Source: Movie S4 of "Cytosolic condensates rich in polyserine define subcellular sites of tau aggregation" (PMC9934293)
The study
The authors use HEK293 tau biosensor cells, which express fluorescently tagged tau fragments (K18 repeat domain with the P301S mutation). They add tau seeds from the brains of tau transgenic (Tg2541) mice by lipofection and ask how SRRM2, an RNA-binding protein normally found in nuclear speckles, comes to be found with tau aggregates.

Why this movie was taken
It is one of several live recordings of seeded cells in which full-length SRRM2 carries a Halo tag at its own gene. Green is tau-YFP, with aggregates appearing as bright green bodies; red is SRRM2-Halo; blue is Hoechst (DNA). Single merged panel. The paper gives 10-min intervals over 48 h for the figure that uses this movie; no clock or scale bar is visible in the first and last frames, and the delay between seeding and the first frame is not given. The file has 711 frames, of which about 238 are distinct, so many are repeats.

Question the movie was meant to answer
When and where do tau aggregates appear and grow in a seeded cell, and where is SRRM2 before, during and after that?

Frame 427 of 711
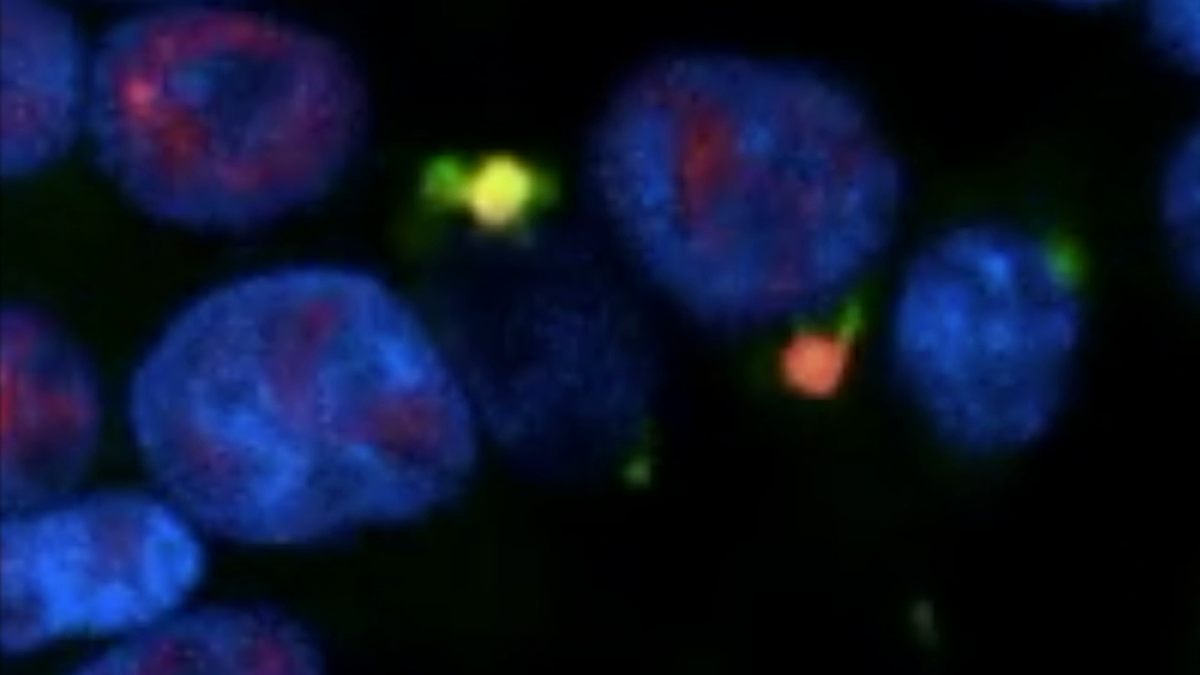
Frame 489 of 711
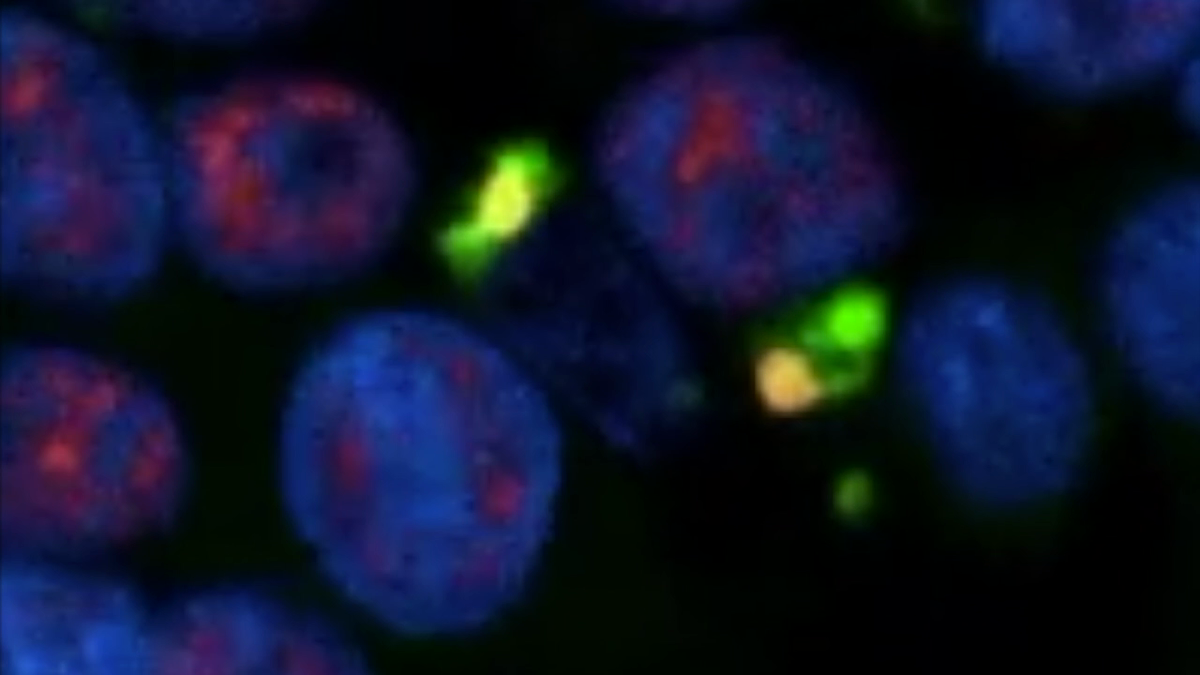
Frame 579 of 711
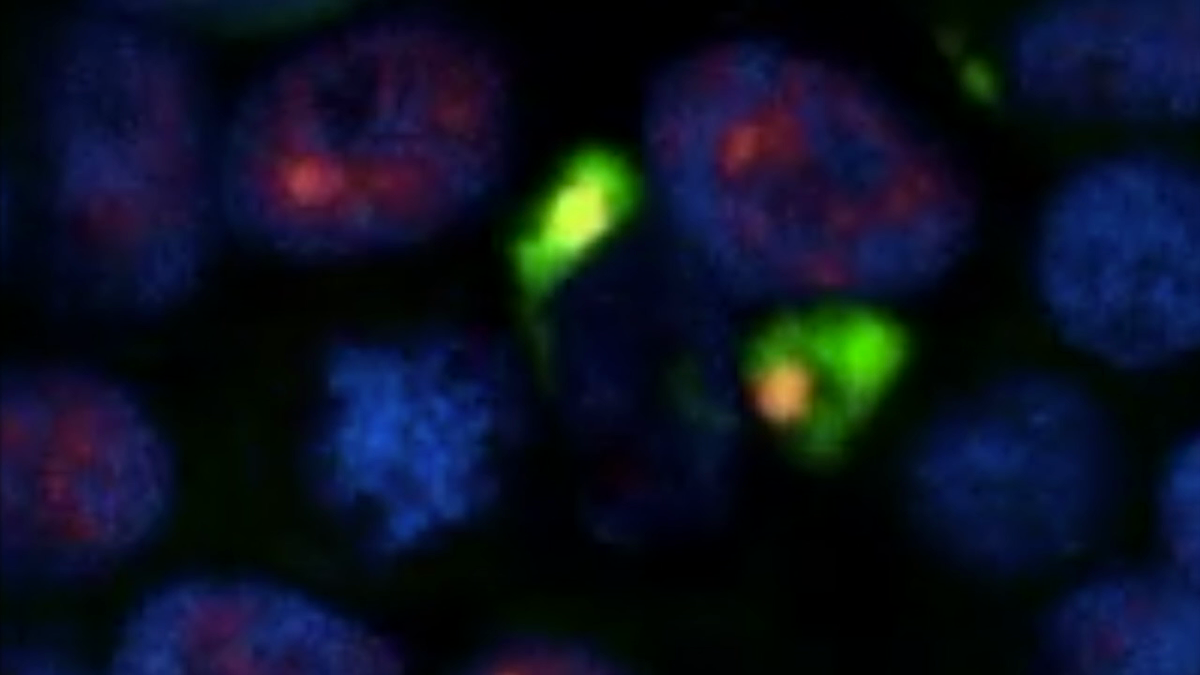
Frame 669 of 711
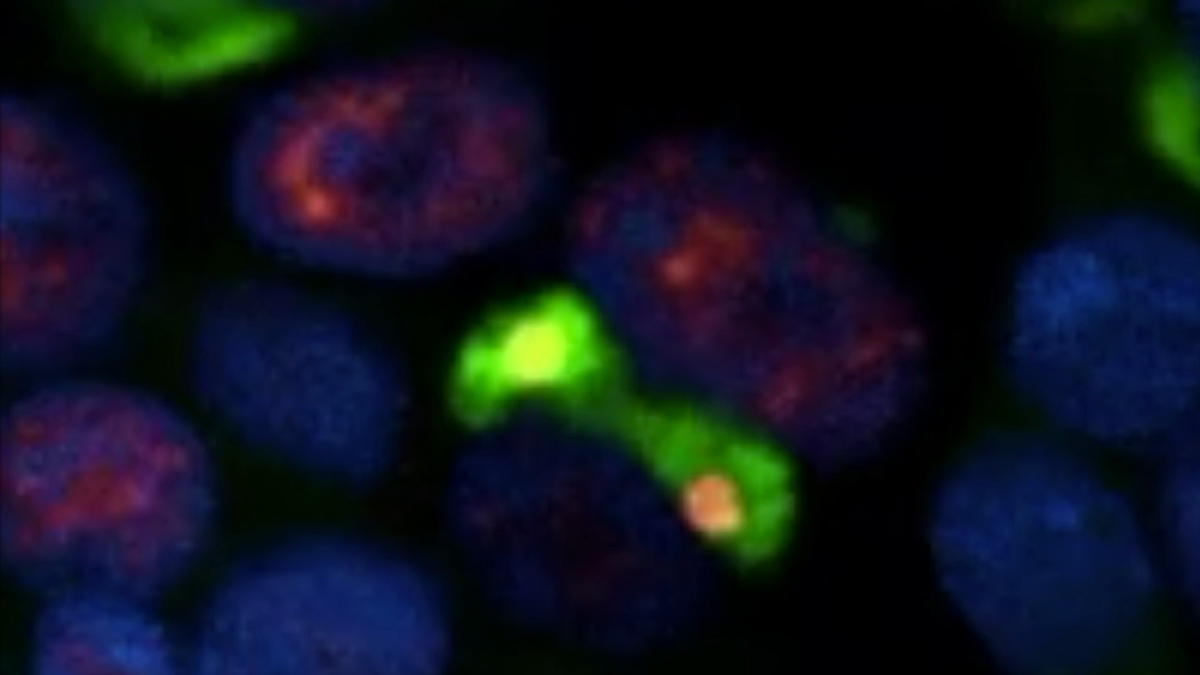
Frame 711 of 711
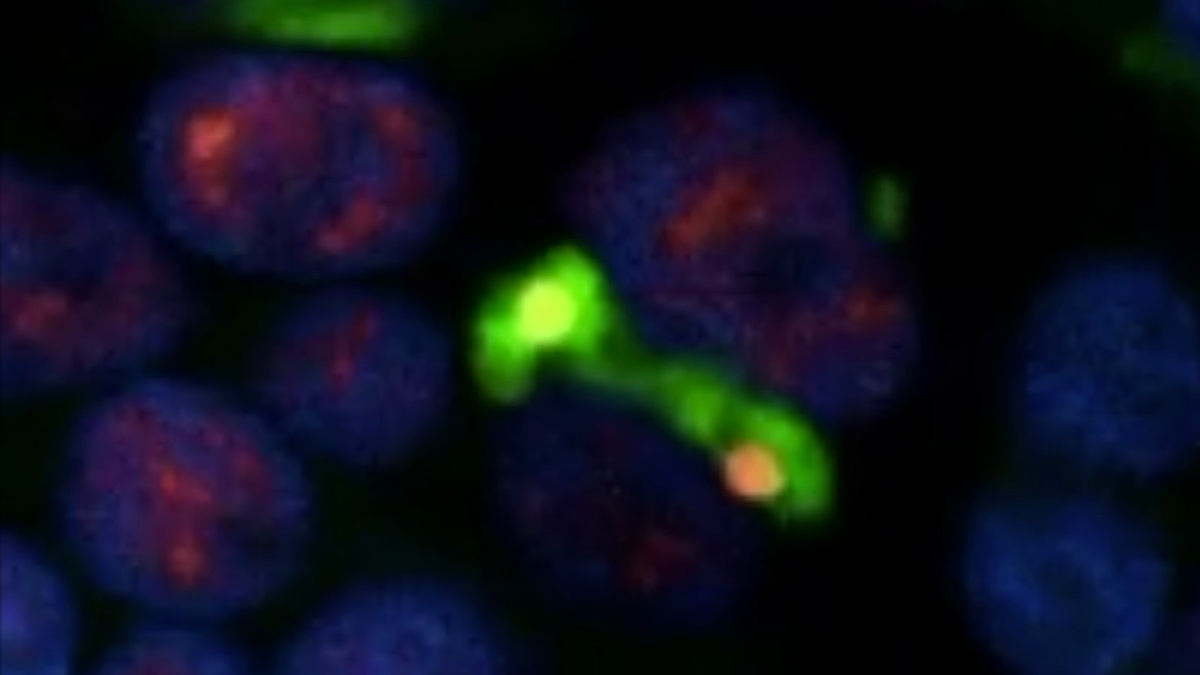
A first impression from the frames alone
Sister SRRM2 bodies end in different states: one is mixed with tau, the other stays a discrete ball. Seen: the first body becomes strongly double-positive by 406-427 and stays so. The second keeps a compact, SRRM2-dominated core of nearly constant size for over 15 h (10-min images assumed), even after continuous tau joins both. Inference: bodies of common origin may differ in material state, age at tau contact, or tau species, and contact alone does not mix the proteins. Depth overlap and a saturated tau signal on the first core could exaggerate the difference.

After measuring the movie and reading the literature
Two SRRM2 bodies carry different tau loads
In one cell that went through division, two balls of the nuclear protein SRRM2 both gained tau signal, but one became saturated with tau while the other gained less, partly lost it again, and stayed visible as a ball inside the joined tau mass.

What cannot be tested comes first: there are no raw channels, z-stacks or bleaching data, so nothing here measures material state or true mixing. The evidence is one sister pair in one cell.

When a cell divides, nuclear speckle proteins such as SRRM2 gather into round cytoplasmic bodies. Two such bodies form in this mitosis and tau later grows at both. The first reader saw one mix with tau while the other stayed a separate ball.

The visible difference is real: the first body is greener in 113 of 113 distinct kept frames after 427, by a median of 88 grey levels. It starts to gain tau near frame 355, the second near 405, about 2.8 h later. The second keeps a compact, nearly constant apparent size.

The either/or description fails. The display red of SRRM2 itself contains green. After correction, the second body's tau climbs to about 0.70 of full scale near frame 510, falls to 0.31 at 640-680, and partly returns to 0.49. It is at or above its surroundings in 37 of 37 early frames and below them in 29 of 29 late frames. The drop persists among frames matched for apparent size (0.66 to 0.41) while the surroundings do not dim, so focus is not the whole cause. Against this, late green still follows apparent size (r=0.53 to 0.72), and the red of both bodies is saturated, as is the green of the first.

One body in Movie S1 behaves similarly: green falls from 249 to 112 in 16 frames while red stays near 215, and tau draws out as an attached tail; a neighbour stays bright. No other opened movie (S3, S6, S7, S11) gives a clean case, so the related event is seen in 1 of 5.

The simplest account is timing, amount and position: one body sits inside an earlier, brighter tau mass, and the other at the edge of a later, dimmer one, with some movement in depth. Partial loss of tau from a surviving SRRM2 body is possible (2 candidate bodies in 2 movies) but unproven. Different material states remain untested.

The paper prints this cell in Fig. 4C, where one white and one pink core are plain. Its text treats only where aggregates start, and Figs. S3, 5 and 7 do not address the difference. The nearest later work I opened, PMC12926022, shows polyserine on the surface of tau fibres, a fitting precedent for incomplete mixing. What is left as new is only the rise and fall of tau signal in the second body.

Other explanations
1. Real partial loss or exclusion of tau from an intact SRRM2 body (about 25%). For: the matched-area drop in S4; one S1 body goes from green 249 to 112 over frames 217-233 with red 219 to 213, while a neighbour stays at 249. Against: n = 2 bodies in 2 movies; red saturated; partial recovery at the end of S4; tau may have slid off in depth.
2. Focus drift alone (about 15%). For: area-green correlation late and late recovery. Against: drop persists at matched area and red, surroundings do not dim, and the sign of the core 1-core 2 difference holds in 113/113 frames.
3. Different material state or age, as first proposed (about 5%). No test in these data. Both bodies appear in one mitosis, within about 20 file frames. 'Contact alone does not mix' goes against core 2's early gain of tau signal, unless that was overlap.
4. Saturation as the whole story: rejected; core 2 green is not clipped and stays below core 1. It does exaggerate the contrast.

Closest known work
Nearest opened: PMC9934293 (source) prints the same cell in Fig. 4C and reports tau starting at MIGs; what is left is the time course, namely core 2's early tau gain and later drop below its surroundings. PMC12926022 (opened, passages): polyserine assemblies start tau aggregation and polyserine decorates the surface of tau fibres rather than being built in; in vitro and in stress granules, and no paired bodies in the passages read. PMC13524881 (opened, passages): oxidised tau brings SRRM2 into cytoplasmic tau speckles; no paired live tracking in the passages read. PMC12934672 (opened, passages): tau aggregates at nuclear speckles; no unequal bodies in the passages read. PMC8243890 and PMC12706024 (not opened; search openings only): SRRM2 in cytoplasmic lesions in AD; TDP-43 and tau multiphasic co-condensates.

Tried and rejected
Raw green as tau: rejected, pure SRRM2 already gives about 70 green levels; two colour models used instead. Core 1 growth as evidence of mixing: rejected, red leak from the tau colour. Focus as the sole cause of core 2's drop: tested by matched area and regression, not sufficient but contributing. S11 as a repeat: set aside, possible micronucleus; magenta display confounds blue. Whole-field focus loss in S1: rejected, neighbour stays bright.

